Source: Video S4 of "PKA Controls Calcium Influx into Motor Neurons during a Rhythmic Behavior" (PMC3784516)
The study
This rhythmic behaviour is paced by the intestine and includes a posterior body wall muscle contraction (pBoc) and an enteric muscle contraction (Exp). The GABAergic neurons AVL and DVB trigger Exp. The authors alter PKA activity in GABAergic neurons, score the behaviour and image calcium in DVB, in the tail.

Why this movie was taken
It shows one defecation cycle in a young adult of strain unc-13(s69); vjIs58; vjIs76. vjIs58 expresses the calcium sensor GCaMP3 (green, brighter when calcium rises) in AVL and DVB. vjIs76 expresses PKA[DN], a regulatory subunit (KIN-2a G310D) designed not to bind cAMP and so to keep PKA inhibited, in GABAergic neurons. unc-13(s69) nearly paralyses the worm for imaging. Single panel, widefield fluorescence, 40x oil objective, worm on its side on agarose with food. About 4 frames per second; the printed clock runs from 50.8 to 66.1 s of a longer recording. Scale not given.

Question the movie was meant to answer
Does GCaMP3 fluorescence in the synaptic region of DVB change during a defecation cycle when PKA is inhibited in GABAergic neurons, and which muscle contractions are seen?

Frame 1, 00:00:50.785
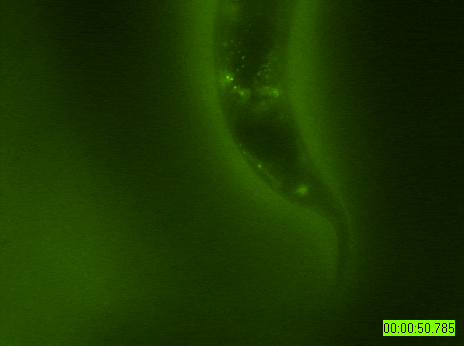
The system is the worm's defecation clock and its output to the gut muscles. In other work, calcium oscillations in the intestine start a cycle roughly every 50 s. Intestinal protons then trigger pBoc directly in body wall muscle, without neurons. The intestinal peptide NLP-40 acts on AVL and DVB through the receptor AEX-2, and both neurons spike about 3 s after the intestinal calcium wave in freely moving worms [PMC9120479]; AEX-2 is thought to raise cAMP and activate PKA. The GABA the neurons release excites the enteric muscles, producing Exp. Here PKA[DN] tests whether DVB still shows a calcium rise once the intestine has fired. The unc-13(s69) background nearly paralyses the worm, yet this study's wild-type control in the same background still performs Exp. Both the GCaMP3 signal and Exp are therefore usable readouts.

The tail is relaxed, with a smooth tapering outline and no sign of contraction. DVB is probably represented by the compact, modestly bright spot near the tail base and the thin beaded process running forward along what is likely the ventral side; one frame cannot firmly separate soma from synaptic region. The sharp specks farther forward are probably autofluorescent gut granules marking the posterior intestine, useful landmarks for pBoc. The worm appears to be between contractions, with this faint signal as the provisional GCaMP3 baseline.

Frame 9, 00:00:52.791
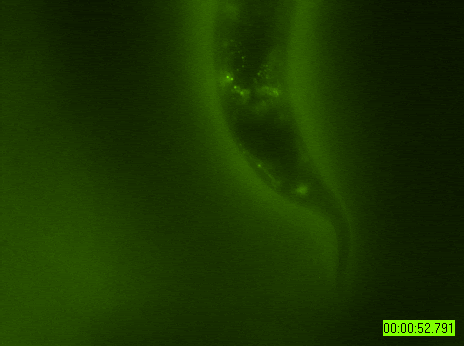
The defecation circuit stays quiet for these two seconds. The posterior gut granules keep their spacing and the body outline holds its width, so neither pBoc nor Exp has begun. DVB's presumed spot near the tail base stays at about its starting brightness, with no sustained GCaMP3 rise, so this is a steady baseline rather than the tail end of an earlier transient.

The thin process running forward from it looks slightly more continuous, but its beads do not brighten together and the spot does not follow. A small focus or posture shift explains this better than calcium entry.

Quiet is expected here even with normal PKA, because in other work DVB is activated only after the intestine starts a cycle, so this interval says nothing yet about PKA[DN]. The informative window should open with pBoc, which bypasses neurons and so should survive both PKA[DN] in GABAergic neurons and unc-13(s69).

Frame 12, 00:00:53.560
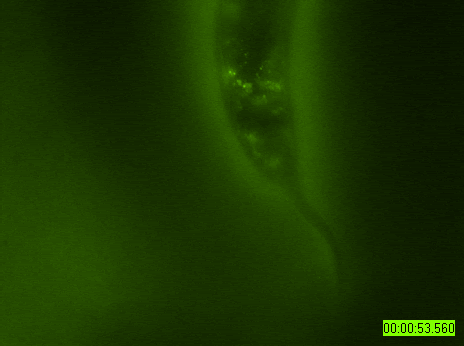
The worm has started pBoc: the posterior body wall muscles are shortening and pulling the tail base toward the head. The presumed DVB spot and its process travel forward together, while the posterior gut granules shift much less. The stretch of body between granules and spot loses just over a quarter of its length, so this is local contraction rather than whole-worm drift. Movement is modest in the first quarter second, then grows quickly and has not clearly ended.

The intestine has therefore probably just fired its calcium signal and released protons onto the muscle. As predicted, this step persists despite PKA[DN] in GABAergic neurons and unc-13(s69).

DVB shows no GCaMP3 rise. Its spot looks broader and fainter, most likely because contraction moves it out of focus, so the dimming is not evidence of falling calcium. pBoc starts near 53.1 s. In this study's recordings of wild-type and GABA-deficient unc-25 worms in the same unc-13 background, the DVB spike begins roughly 5 to 6 s after pBoc onset, so normal activation would be expected around 58 to 59 s. Silence now is uninformative about PKA[DN].

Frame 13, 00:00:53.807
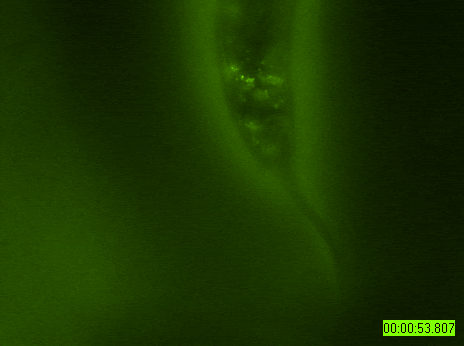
The posterior body wall muscles are still shortening, so pBoc has not peaked. In a quarter second the presumed DVB spot and process are carried forward together, keeping nearly the same spacing, while the posterior gut granules follow by less than half as far. The stretch from granules to spot loses roughly another tenth of its length, mostly between the last granules and the process. The tail base is therefore being drawn almost as a unit against the back of the intestine, which probably pushes gut contents forward.

The muscle drive, attributed in other work to protons released by the intestine, is evidently still acting, with no sign of relaxation. DVB shows no GCaMP3 rise: its spot is fainter and more diffuse, again most simply a focus loss as the tissue moves. At about 0.7 s after pBoc onset, it is still too early for normal DVB activation, so this silence does not yet test PKA[DN]. No separate Exp is visible.

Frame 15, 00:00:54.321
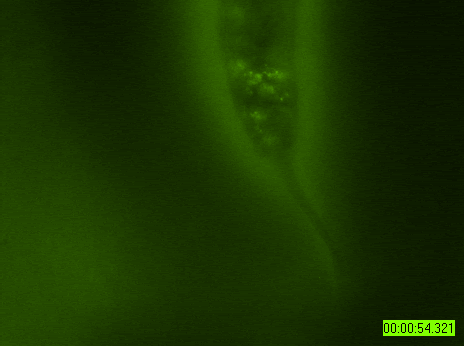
PBoc is nearing its peak: the posterior body wall muscles are still shortened, but the shortening is slowing sharply. Most of this interval's forward travel of the presumed DVB spot and process occurs in the first quarter second, with only a small creep afterward and no rebound. The stretch from posterior gut granules to spot loses roughly another tenth of its length, while the granules themselves shift forward less, so the back of the intestine is still being compressed. Muscle force is probably coming into balance with the resistance of the gut, its contents and the cuticle; proton drive may also be starting to fade, but movement alone cannot separate these.

DVB still shows no GCaMP3 rise, as its spot and beads stay faint. Several granules, which do not report neuronal calcium, also blur, supporting focus loss as the reason for the dimness. At about 1.2 s after pBoc onset, normal DVB activation is not yet due. No separate Exp is visible.

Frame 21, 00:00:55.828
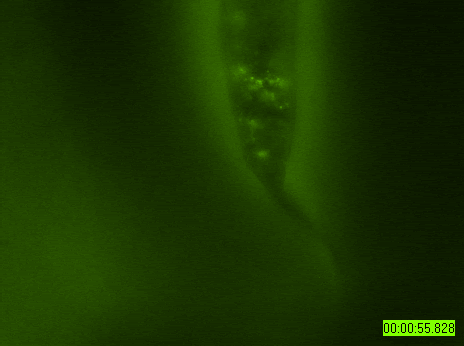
The posterior body wall muscles have passed peak pBoc and are relaxing. After a brief hold, the presumed DVB spot moves back toward the tail, and the beaded process and posterior gut granules follow over shorter distances. The granule-to-spot stretch regains roughly an eighth of its length, fairly smoothly and much more slowly than it shortened. Probably the proton drive is fading as the intestine reabsorbs protons, letting the elastic cuticle and compressed gut re-extend the tail.

The spot becomes brighter and more compact, recovering to about its level before pBoc, but this is weak evidence for calcium entry: it sharpens gradually as the tissue returns, and the process beads do not brighten with it. Refocusing is the simpler explanation, and it supports the earlier reading that the dimming was focus loss.

No abrupt Exp-like movement interrupts the relaxation. At about 2.7 s after pBoc onset, the 5 to 6 s lag of this study's control recordings has not elapsed, so the test of PKA[DN] has not yet begun.

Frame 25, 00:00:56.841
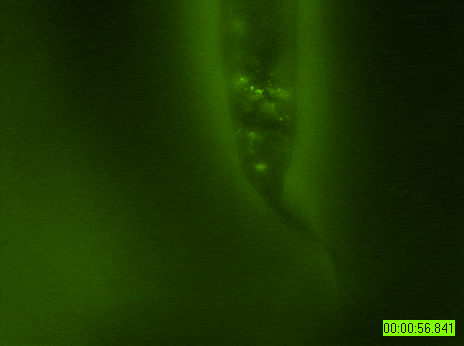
The posterior body wall muscles keep relaxing after pBoc, but the tail is now settling back mostly as a unit. The presumed DVB spot, its process and the posterior gut granules all move tailward by similar distances, so the granule-to-spot stretch regains only about 4% of its length. Lengthening has therefore probably shifted to body farther forward, with the gut and cuticle recoiling as muscle tension fades. The return is faster in the first half second than in the second, and no abrupt Exp-like jerk interrupts it.

DVB shows no clear GCaMP3 rise. Its spot stays compact and brightens modestly, by about a fifth at its centre, while the process beads stay faint and some granules sharpen too, so refocusing still explains the small gain. At about 3.7 s after pBoc onset, DVB would still be silent in this study's wild-type recording, where the spike begins about 6 s after onset. The present silence therefore does not yet count for or against a block by PKA[DN].

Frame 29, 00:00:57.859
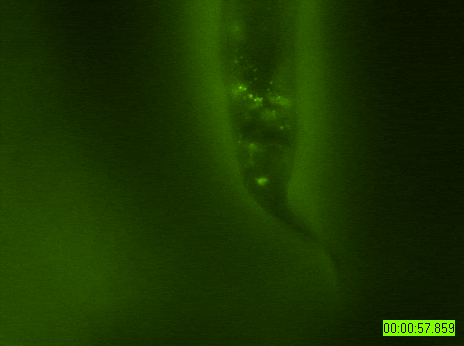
The posterior body wall muscles are still relaxing after pBoc, and the tail continues its smooth return. The presumed DVB spot moves tailward farther than the posterior gut granules, so the stretch between them regains roughly another 8%. Local re-extension therefore continues alongside the shared backward movement, probably driven by cuticle and gut recoil as muscle tension fades. No abrupt Exp-like movement interrupts it.

The presumed DVB spot becomes noticeably brighter and sharper, by about 30% at its centre and steadily through the interval, so a small GCaMP3 rise cannot be dismissed outright. However, small granules farther forward come into focus over the same period, and the blurred process shows no comparable brightening. Refocusing probably explains much of the gain: DVB's spike in this study's control recordings rises within about half a second and lights the process strongly, unlike this slow change in the spot alone. At about 4.7 s after pBoc onset, DVB is just reaching the time at which controls fire, so the absence of a transient so far is only the start of the test of PKA[DN].

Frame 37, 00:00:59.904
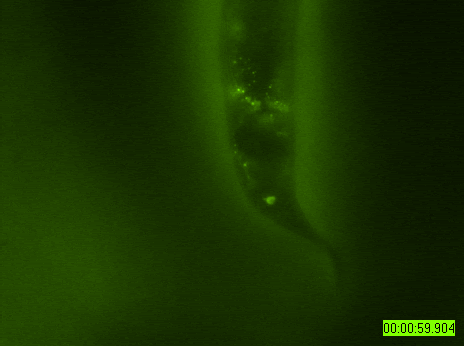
DVB passes through its expected firing time without a spike in the process, while the tail keeps re-extending after pBoc. In this study's wild-type and unc-25 recordings, DVB's calcium spike begins about 5 to 6 s after pBoc onset and raises the signal of the ventral process four- to fivefold for 1 to 2 s. Here, from about 4.9 to 6.9 s after onset, the process between soma and beads stays flat. It is blurred at first and sharpens into beads by the end, but a spike of control strength should have shown through that blur.

The spot now resolves into a rim around a dimmer centre, suggesting a soma whose nucleus contains little GCaMP3. It is therefore probably DVB's cell body, making the process the better candidate for the synaptic region. The soma brightens to a peak near 59 s, then begins to dim slightly. It sharpens as it brightens, and its light summed over a wider area changes little from the level before pBoc, so refocusing probably dominates; a small calcium rise confined to the soma cannot be excluded.

The soma travels tailward about four times as far as the posterior gut granules, and the granule-to-soma stretch regains roughly 18%. The pace is slow and even until it quickens in the last half second, always away from the gut, so it fits recoil rather than Exp. The silent process fits PKA[DN] blocking activation.

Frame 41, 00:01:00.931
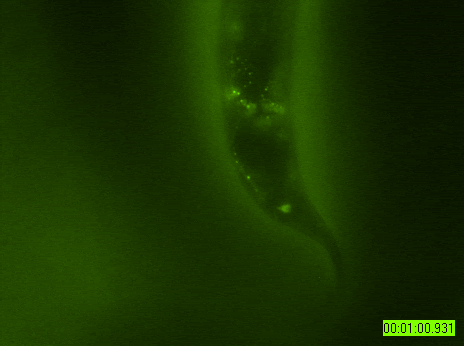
The tail continues to recover from pBoc, with no sign of the Exp that wild type performs at about this delay. The presumed DVB soma and the beaded process move tailward much farther than the posterior gut granules, and the granule-to-soma stretch regains roughly another 7%. Most of that comes in the first half second, after which movement slows to a creep. The soma also shifts dorsally, away from the process, as the tail base regains a smoother taper. This fits cuticle and gut recoil as muscle tension fades. In this study's wild-type recording, Exp comes about 7 s after pBoc onset as a sharp jerk toward the gut, a rebound and a release of gut contents; none of these occurs here.

The soma shows a short point directed toward the ventral side. This fits DVB's known anatomy, with an axon running ventrally and then forward, and supports the process as the synaptic region. Its beads line up more clearly, but neither they nor the stretch nearest the soma brighten. The soma itself dims by roughly a tenth overall and more at its centre, either through slipping focus or as a small somatic calcium signal fades. At about 7.8 s after pBoc onset, DVB still shows no calcium transient in its process, so even a moderately delayed response looks less likely.

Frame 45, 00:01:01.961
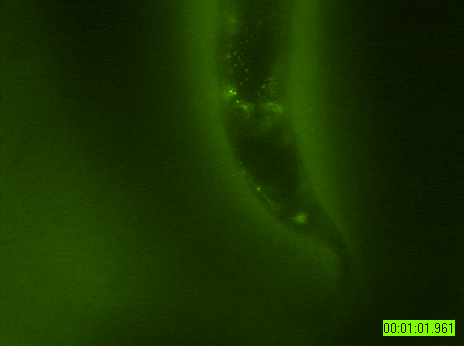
The tail has not finished recovering from pBoc. After a brief near-stall, it resumes lengthening between the back of the intestine and the tail base. DVB's presumed soma and its beaded process move tailward together while the posterior gut granules edge slightly forward, and the granule-to-soma stretch gains roughly 14%. Further muscle relaxation or elastic recoil is the likely cause, although a small spontaneous posture change could contribute. The movement spreads over about three-quarters of a second without a twitch and rebound, the soma moves away from the gut and no gut contents are released, so it does not look like Exp.

DVB still shows no GCaMP3 rise. Its soma becomes dimmer and fuzzier as it moves, most simply through focus loss. The axon between the beads appears as a fine line, but the beads do not brighten together. At about 8.9 s after pBoc onset, the synaptic region remains silent, still consistent with PKA[DN] blocking activation.

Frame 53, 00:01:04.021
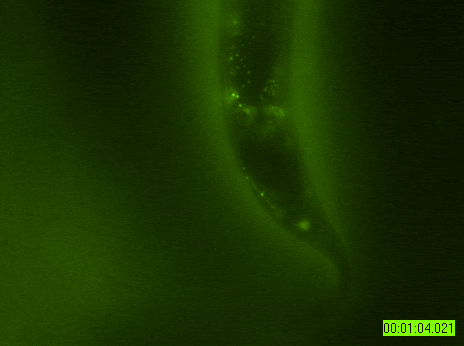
The tail now finishes its return from pBoc and comes to rest. Over roughly the first second, DVB's presumed soma and beaded process drift tailward with the posterior gut granules. The soma goes nearly twice as far, so the granule-to-soma stretch gains only about 3%. For the remaining second, soma, beads and granules hold still. A smooth slowdown into a stable position, without rebound, suggests that muscle tension has largely gone and that cuticle and gut recoil are balanced. It also makes the previous interval's renewed lengthening look more like late relaxation than a separate posture change. No Exp-like jerk is visible.

The pause gives a cleaner view of DVB, because movement no longer confounds brightness. The soma looks slightly rounder and a little brighter as it settles, then stays level, while the synaptic beads keep their faint, steady signal. At about 10.9 s after pBoc onset, this is the flat trace expected if PKA[DN] prevents the calcium response. The wild-type recording from this study, in the same unc-13 background, shows what is missing: a strong axonal spike followed by Exp. One animal of each kind still cannot fix the cause.

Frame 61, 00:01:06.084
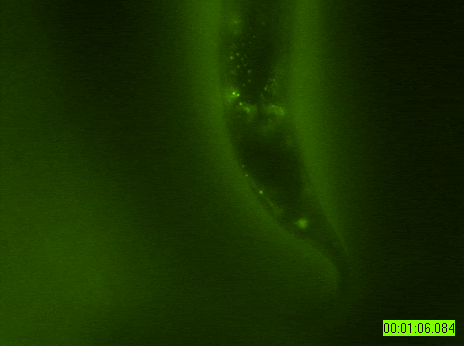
The defecation circuit stays quiet, and this cycle ends without a visible DVB response. The tail is almost at rest: DVB's soma and beaded process creep slightly forward, shortening the granule-to-soma stretch by only about 1%. This gradual settling has no twitch and rebound, so it is not Exp.

With the tissue this steady, DVB's soma and synaptic beads keep a level GCaMP3 signal to about 13 s after pBoc onset. A response delayed by several seconds is therefore unlikely, although a very small rise could escape detection by eye.

The movie thus shows pBoc but neither a clear calcium transient in DVB's synaptic region nor Exp. The intestinal clock probably fired, and the failure lies somewhere between intestinal firing and calcium entry into DVB. Because PKA[DN] is expressed in GABAergic neurons, a fault inside DVB, or in AVL, which is coupled to DVB by gap junctions in other work [PMC9120479], is more likely than failed NLP-40 release, which is not visible here. That fits PKA acting downstream of AEX-2 to make these neurons excitable. unc-13(s69) does not explain the missing Exp, since this study's wild-type control in that background expels normally; the silent DVB is a sufficient explanation.

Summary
In other work, an intestinal calcium oscillation paces each defecation cycle: protons trigger pBoc directly in muscle, then NLP-40 activates AVL and DVB through AEX-2, and their GABA drives Exp. The tail was relaxed and DVB's presumed signal steady from 50.8 to about 53.1 s. The posterior body wall muscles then contracted, pulling DVB's soma and beaded process toward the posterior intestine. At 53.8 s the granule-to-soma stretch was about a third shorter than at the start, and it was shortest, by about 40%, near 54.3 s. Relaxation began near 54.8 s and continued, in steps, until about 63 s; the tail then lay almost still until 66.1 s. DVB's process never brightened as it does in wild type, and no Exp-like jerk interrupted the recovery. The muscle branch of the motor program evidently ran, whereas the neuronal branch gave no visible output. PKA[DN] in DVB, or in AVL, which is coupled to it, probably prevents firing, though failed NLP-40 release would look the same here.

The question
Largely yes for this animal. pBoc is clear (53.1 to 54.3 s) and Exp is absent. No GCaMP3 transient appears in DVB's synaptic region. In this study's recordings in the same unc-13(s69) background, the DVB spike begins about 6 s after pBoc onset in wild type and about 5 s in GABA-deficient unc-25, and raises the signal of the process four- to fivefold; that corresponds to about 58 to 59 s here. The process stays flat through that time and afterwards. It is blurred until about 59 s, so a weak or brief rise could be missed, but one of control strength should show. Wild type then expels about 7 s after pBoc onset, with a jerk and released gut contents, so unc-13(s69) does not account for the missing Exp. The result resembles the aex-2 recording, with pBoc but neither spike nor Exp. One animal per genotype cannot by itself prove that PKA[DN] is the cause.

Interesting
1. Relaxation was slow. The tail needed about 7.6 s from peak pBoc to regain 90% of its excursion, against about 5.5 s in the wild-type recording, 4.1 s in unc-25 and 3.5 s in aex-2, all also in unc-13(s69). That background alone therefore does not explain it. Proton signalling may decay slowly, or posture and agarose may hinder recoil; single animals cannot say. Imaging muscle calcium and intestinal pH over several cycles would separate these.

2. The granule-to-soma stretch ended about 11% longer than at 50.8 s. Muscle tone may have fallen, or gut contents may have been redistributed; posture or focal drift could also explain it. Confidence is low to moderate. Tracking several cycles with fixed cuticle landmarks would test whether it recurs.

3. DVB's soma peaked in brightness at about 59 to 59.5 s, close to the expected spike time, with its centre nearly twice as bright as before pBoc, then faded by 62 s. The process did not follow, the rise took several seconds, and the soma's light summed over a wider area hardly changed, so refocusing is more likely than calcium. A small somatic calcium rise that fails to become an axonal spike remains possible. Volumetric imaging with a calcium-insensitive red reference in DVB, with and without PKA[DN], would decide.

